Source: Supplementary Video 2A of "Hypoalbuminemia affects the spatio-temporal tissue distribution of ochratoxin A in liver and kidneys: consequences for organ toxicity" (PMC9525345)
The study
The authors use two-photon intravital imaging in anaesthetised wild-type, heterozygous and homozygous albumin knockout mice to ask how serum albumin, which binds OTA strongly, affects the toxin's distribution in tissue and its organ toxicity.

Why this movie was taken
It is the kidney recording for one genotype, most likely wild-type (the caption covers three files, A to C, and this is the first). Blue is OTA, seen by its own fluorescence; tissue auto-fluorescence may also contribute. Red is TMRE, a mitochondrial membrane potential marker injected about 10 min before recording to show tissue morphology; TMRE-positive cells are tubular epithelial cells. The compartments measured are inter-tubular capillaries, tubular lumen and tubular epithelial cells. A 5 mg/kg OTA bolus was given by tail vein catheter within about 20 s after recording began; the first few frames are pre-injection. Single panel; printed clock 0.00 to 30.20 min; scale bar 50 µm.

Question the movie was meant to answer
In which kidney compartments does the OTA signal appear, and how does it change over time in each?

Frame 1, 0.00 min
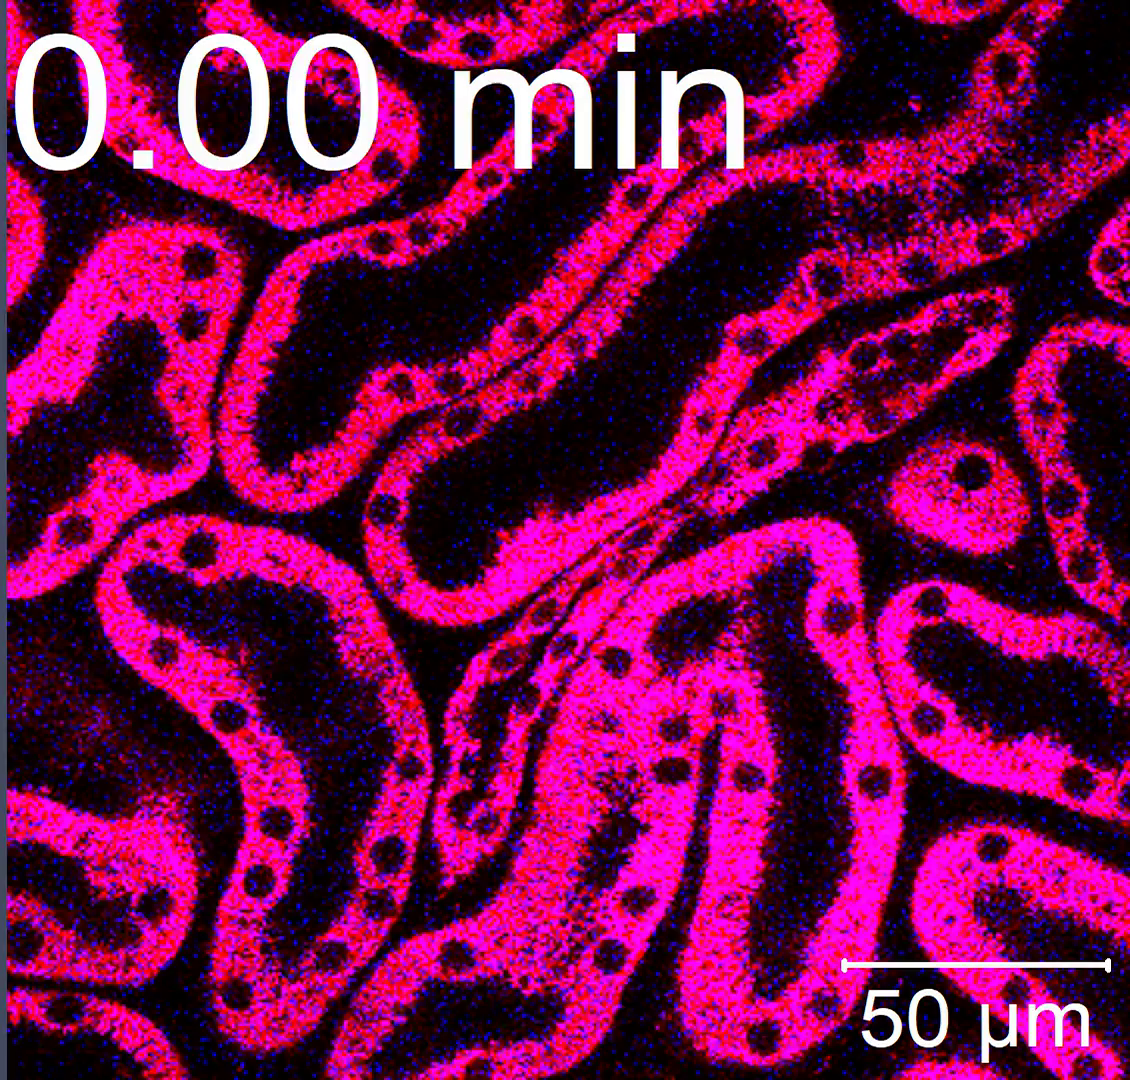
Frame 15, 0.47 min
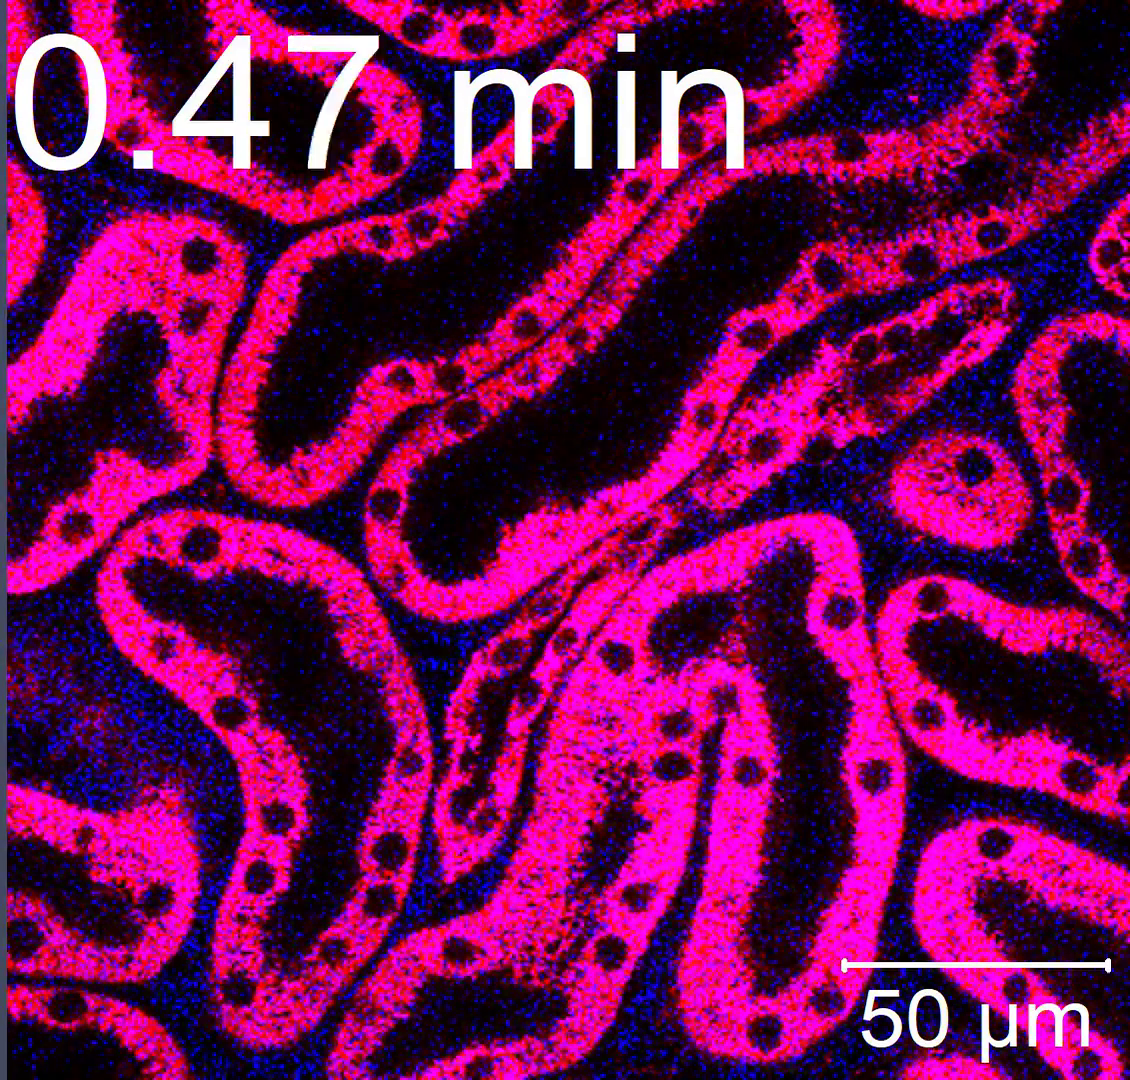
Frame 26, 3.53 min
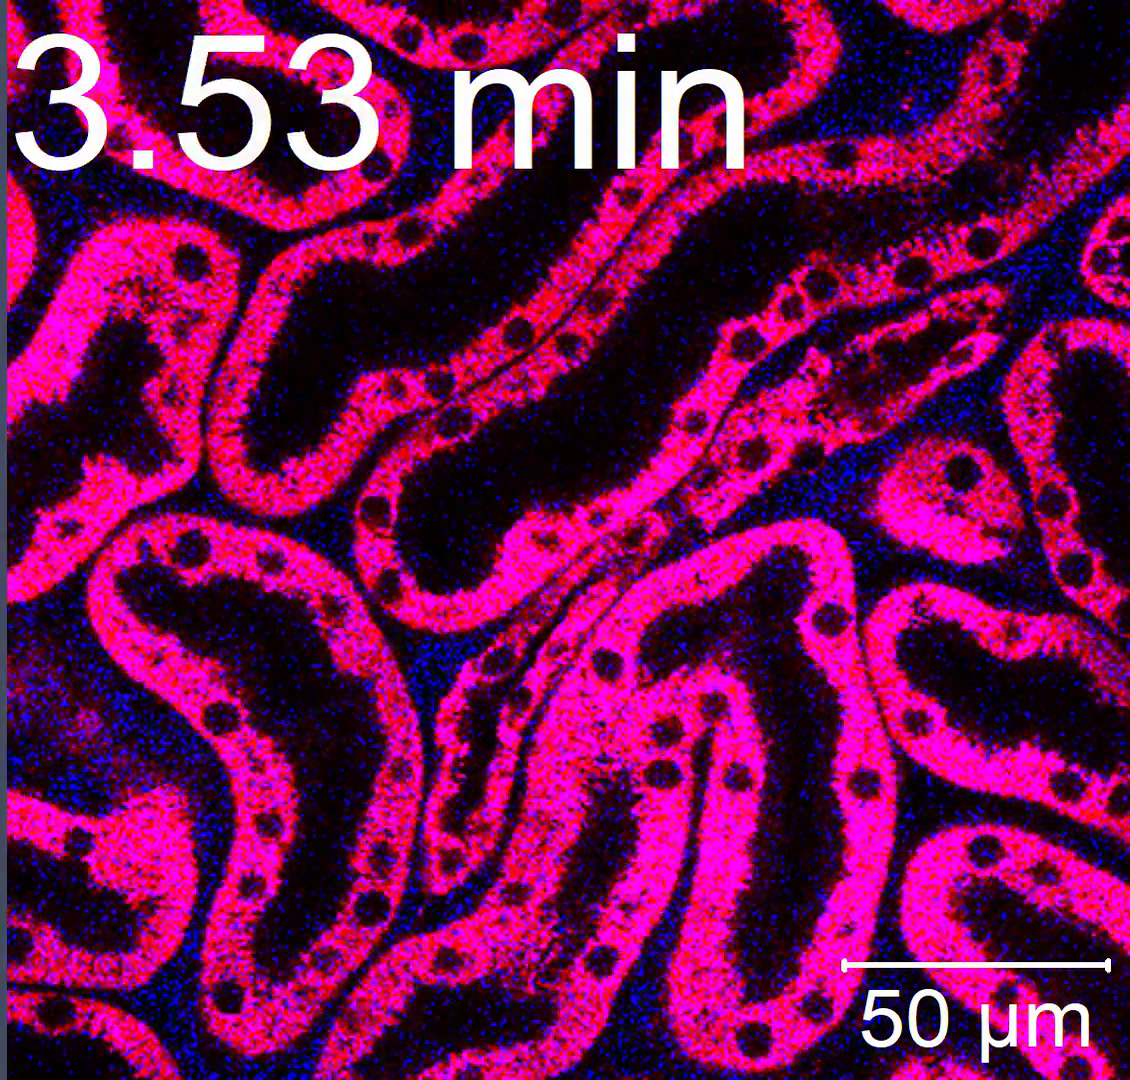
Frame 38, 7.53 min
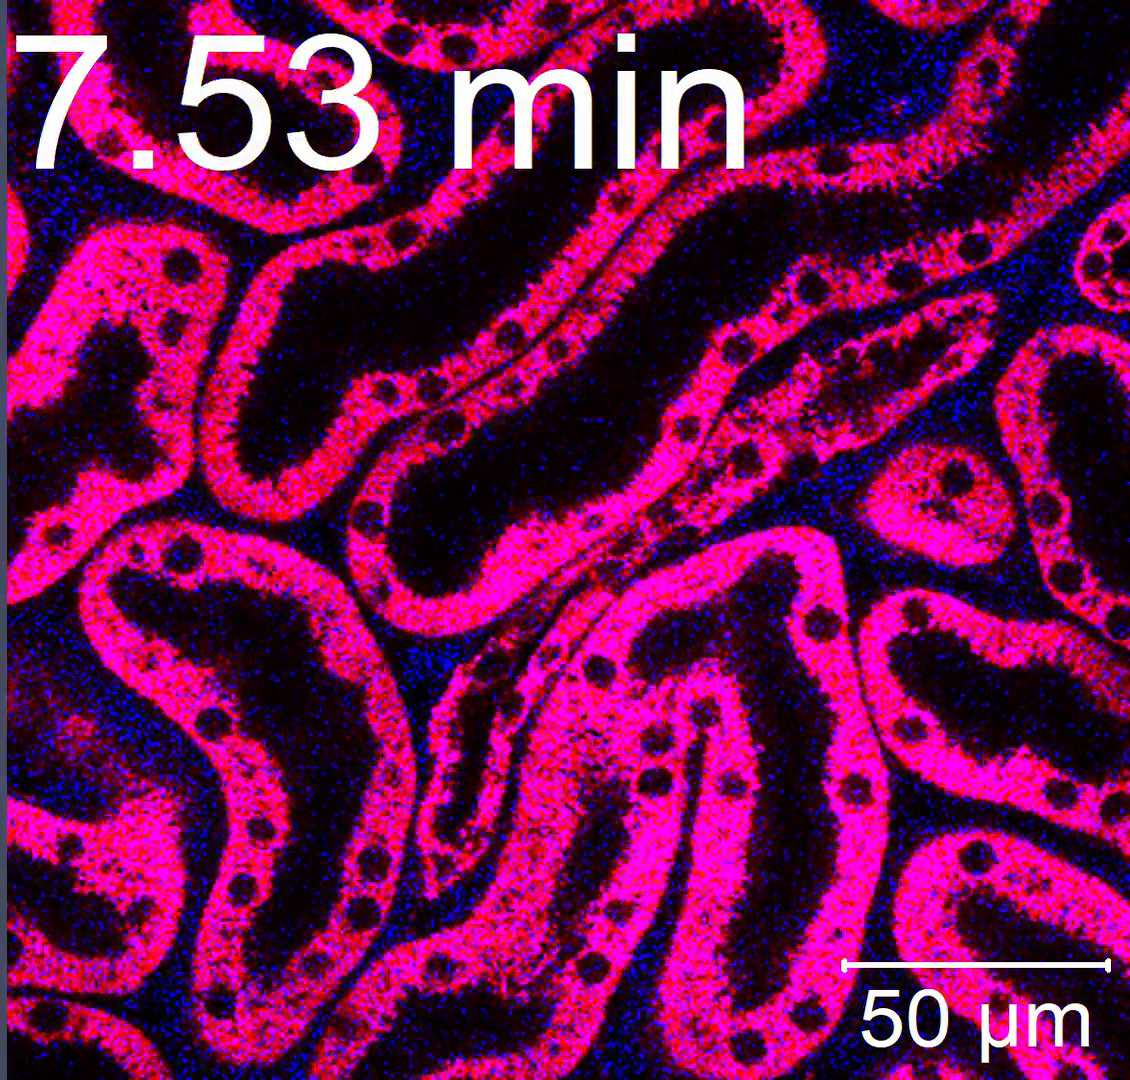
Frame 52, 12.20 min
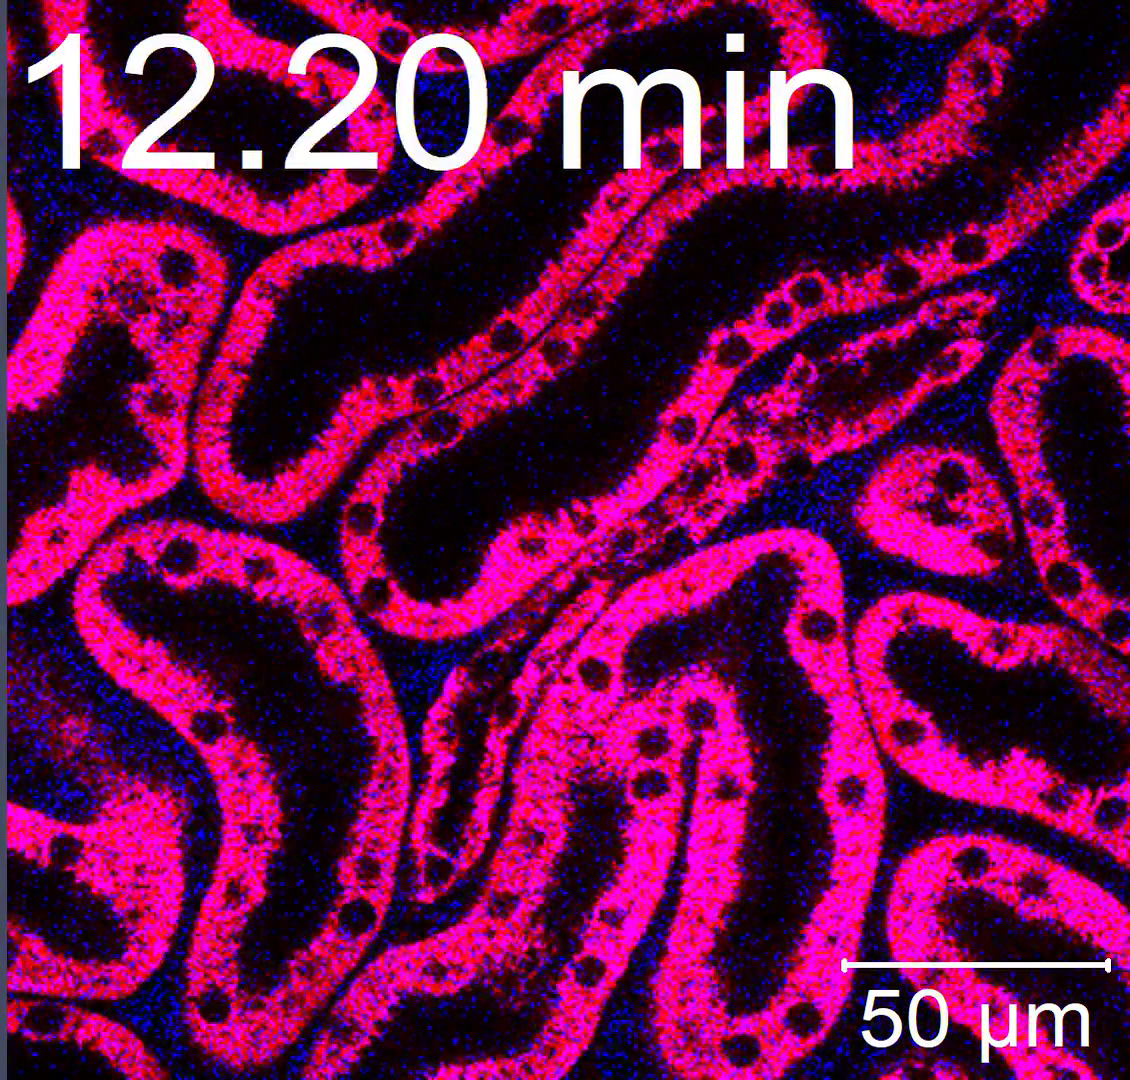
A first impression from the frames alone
A seconds-long filtered OTA pulse ends while the capillaries remain labelled. Seen (note measurements): capillaries start to label at 0.20 min. Two wide lumens rise at 0.23, peak at 0.27 at about a quarter of the capillary gain, and return to baseline by about 0.33 min, when capillaries have lost only about a quarter of their peak. Glow from adjacent capillaries should fall in proportion to them, so it explains this poorly. Inference: the concentrated slug briefly carried more free OTA than albumin had bound, so filtration dropped as binding caught up. Rapid reabsorption, or dimming of free toxin in filtrate, could also shorten the pulse. Smaller rises near 0.30 and 0.45 min in other lumens may be the pulse moving downstream, but they are close to noise. The frame interval lengthens from about 2 s to 20 s after about 0.53 min, so later pulses of this length could be missed.

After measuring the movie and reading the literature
Brief toxin pulse enters wild-type kidney tubules
In one wild-type mouse, two of eight measured kidney tubules brightened with the toxin for a few seconds after injection and then cleared while the blood still carried it, probably because only toxin not yet bound to albumin is filtered, an observation and explanation the same group published in 2021.

The observation is real but narrow: 2 of 8 measured lumens, one injection, one wild-type mouse. Peritubular capillaries begin to fill with ochratoxin A at 0.20 min. Two wide tubules then brighten inside, peaking at 0.27 min at 15.6 and 11.7 display units, 21 and 15 times the frame noise. Two or three frames later about 1 unit remains, while two capillary regions keep 83% of their signal and a third keeps 97%. Blood glow should have left 10-13 units. In one lumen the pulse is as bright in the core as at the wall, red does not change, and clipping is too mild to hide a lasting signal of that size. That these walls are the palest, and that the pulse moves on to other lumens, are not confirmed.

The cause is untested here. No movie has premixed toxin, slow infusion, an inert dye or a glomerulus, and free toxin was not measured. The one dose test available went against the account: the heterozygote, with less albumin, should show a bigger pulse, yet 0 of 9 lumens show a comparable one, although 12 units would have stood 3 to 14 times above noise. The paper plots such a spike; I could not reproduce it.

The albumin-null movie speaks for the account. There 4 of 8 lumens fill early, reach 22-38 units and then fade in step with the blood, at 1.05 to 1.47 times its level. They hold visible toxin for 15 seconds or more, so rapid reabsorption or acid dimming is a weaker explanation. The other four fill slowly and do not track blood. The simplest reading remains that filtration follows unbound toxin, briefly present in the protein-free bolus. Saturation and incomplete mixing cannot be separated, and a sharper arterial spike remains possible.

None of this is new. The source paper reports a weak, transient wild-type lumen signal, prints this very frame as 'Tubules-A' and plots the spike beside the lasting blood plateau. It does not say why the spike ends, but the same group did in 2021: PMC8166722 describes lumen signal returning to baseline while capillaries stay labelled, and proposes that toxin injected without protein is briefly less bound, is filtered, and is then retained as protein-bound toxin. Albumin also brightens ochratoxin A, so blood and lumen intensities are not directly comparable.

What this check adds is small: a lumen-to-blood ratio that collapsed in two wild-type lumens and held in four albumin-null lumens, one mouse each.

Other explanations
1. Capillary glow or out-of-focus blood (about 3%): it should leave 10-13 units in the two lumens and about 1 remains; L1 is bright to its core. The small residue may be glow.
2. Reabsorption or acid dimming ends the pulse (about 10%): against it, 4 of 8 albumin-null lumens hold 10-20 units for 15 s or more. Uptake could be saturated at that load, so not excluded.
3. A glomerular first-pass spike with ordinary proportional filtration and washout (about 17%): explains the rise, and fits the heterozygote no worse. Against it, continued proportional filtration should leave 10-13 units. It survives if the arterial spike was much sharper than the peritubular trace; no glomerulus is in view.
4. Brightness not linear in concentration (about 5% as sole cause): albumins raise OTA fluorescence in vitro, so blood is over-weighted against filtrate. A constant factor cannot make the ratio fall with time; clipping is too mild to hide 10 units.

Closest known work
PMC8166722 (opened), same group, 2021: the same toxin in mouse kidney at 10 mg/kg. Sharp glomerular peak, lasting plateau, transient proximal lumen signal with slight lag, lumen back to baseline while capillaries stay labelled. It proposes that OTA injected without protein is briefly less protein-bound and is filtered, and that bound OTA afterwards passes not at all or very slowly. Different there: double dose, glomerulus in view, no albumin knockout, no lumen/blood ratio in the passages read. Left as new: only that ratio comparison, in one mouse per genotype.
PMC9525345 (source, opened): plots the pulse and supplies the knockout movies.
PMC8979605 (opened): another albumin-binding dye gives a short filtered bolus in lumen and brush border; there albumin-enhanced fluorescence shapes the pattern.
PMC6162703 (opened): albumins raise OTA fluorescence; binding differs strongly between species.
PMC8210690 (opened): freely filtered Lucifer Yellow followed along the proximal tubule, the inert-dye comparison.
PMC9755509 (opened): commentary; albumin as a sponge for OTA.

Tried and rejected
- Capillary glow: rejected as main cause.
- Red bleed-through or a global brightness step: rejected.
- Clipping hiding a lasting lumen signal: rejected for signals near 10 units.
- Moving front along the two wide lumens: five bins each, none resolved at 2 s sampling.
- Pulse travelling to other wild-type lumens: too near noise.
- Pulse in the heterozygote: 0 of 9 lumens; detection power for 12 units was 3-14 SD, weak in three lumens. After about frame 25 those traces drift strongly, probably with movement, and were not used.
- Paleness as a marker of pulsing tubules: not confirmed.
- Liver movies not opened.

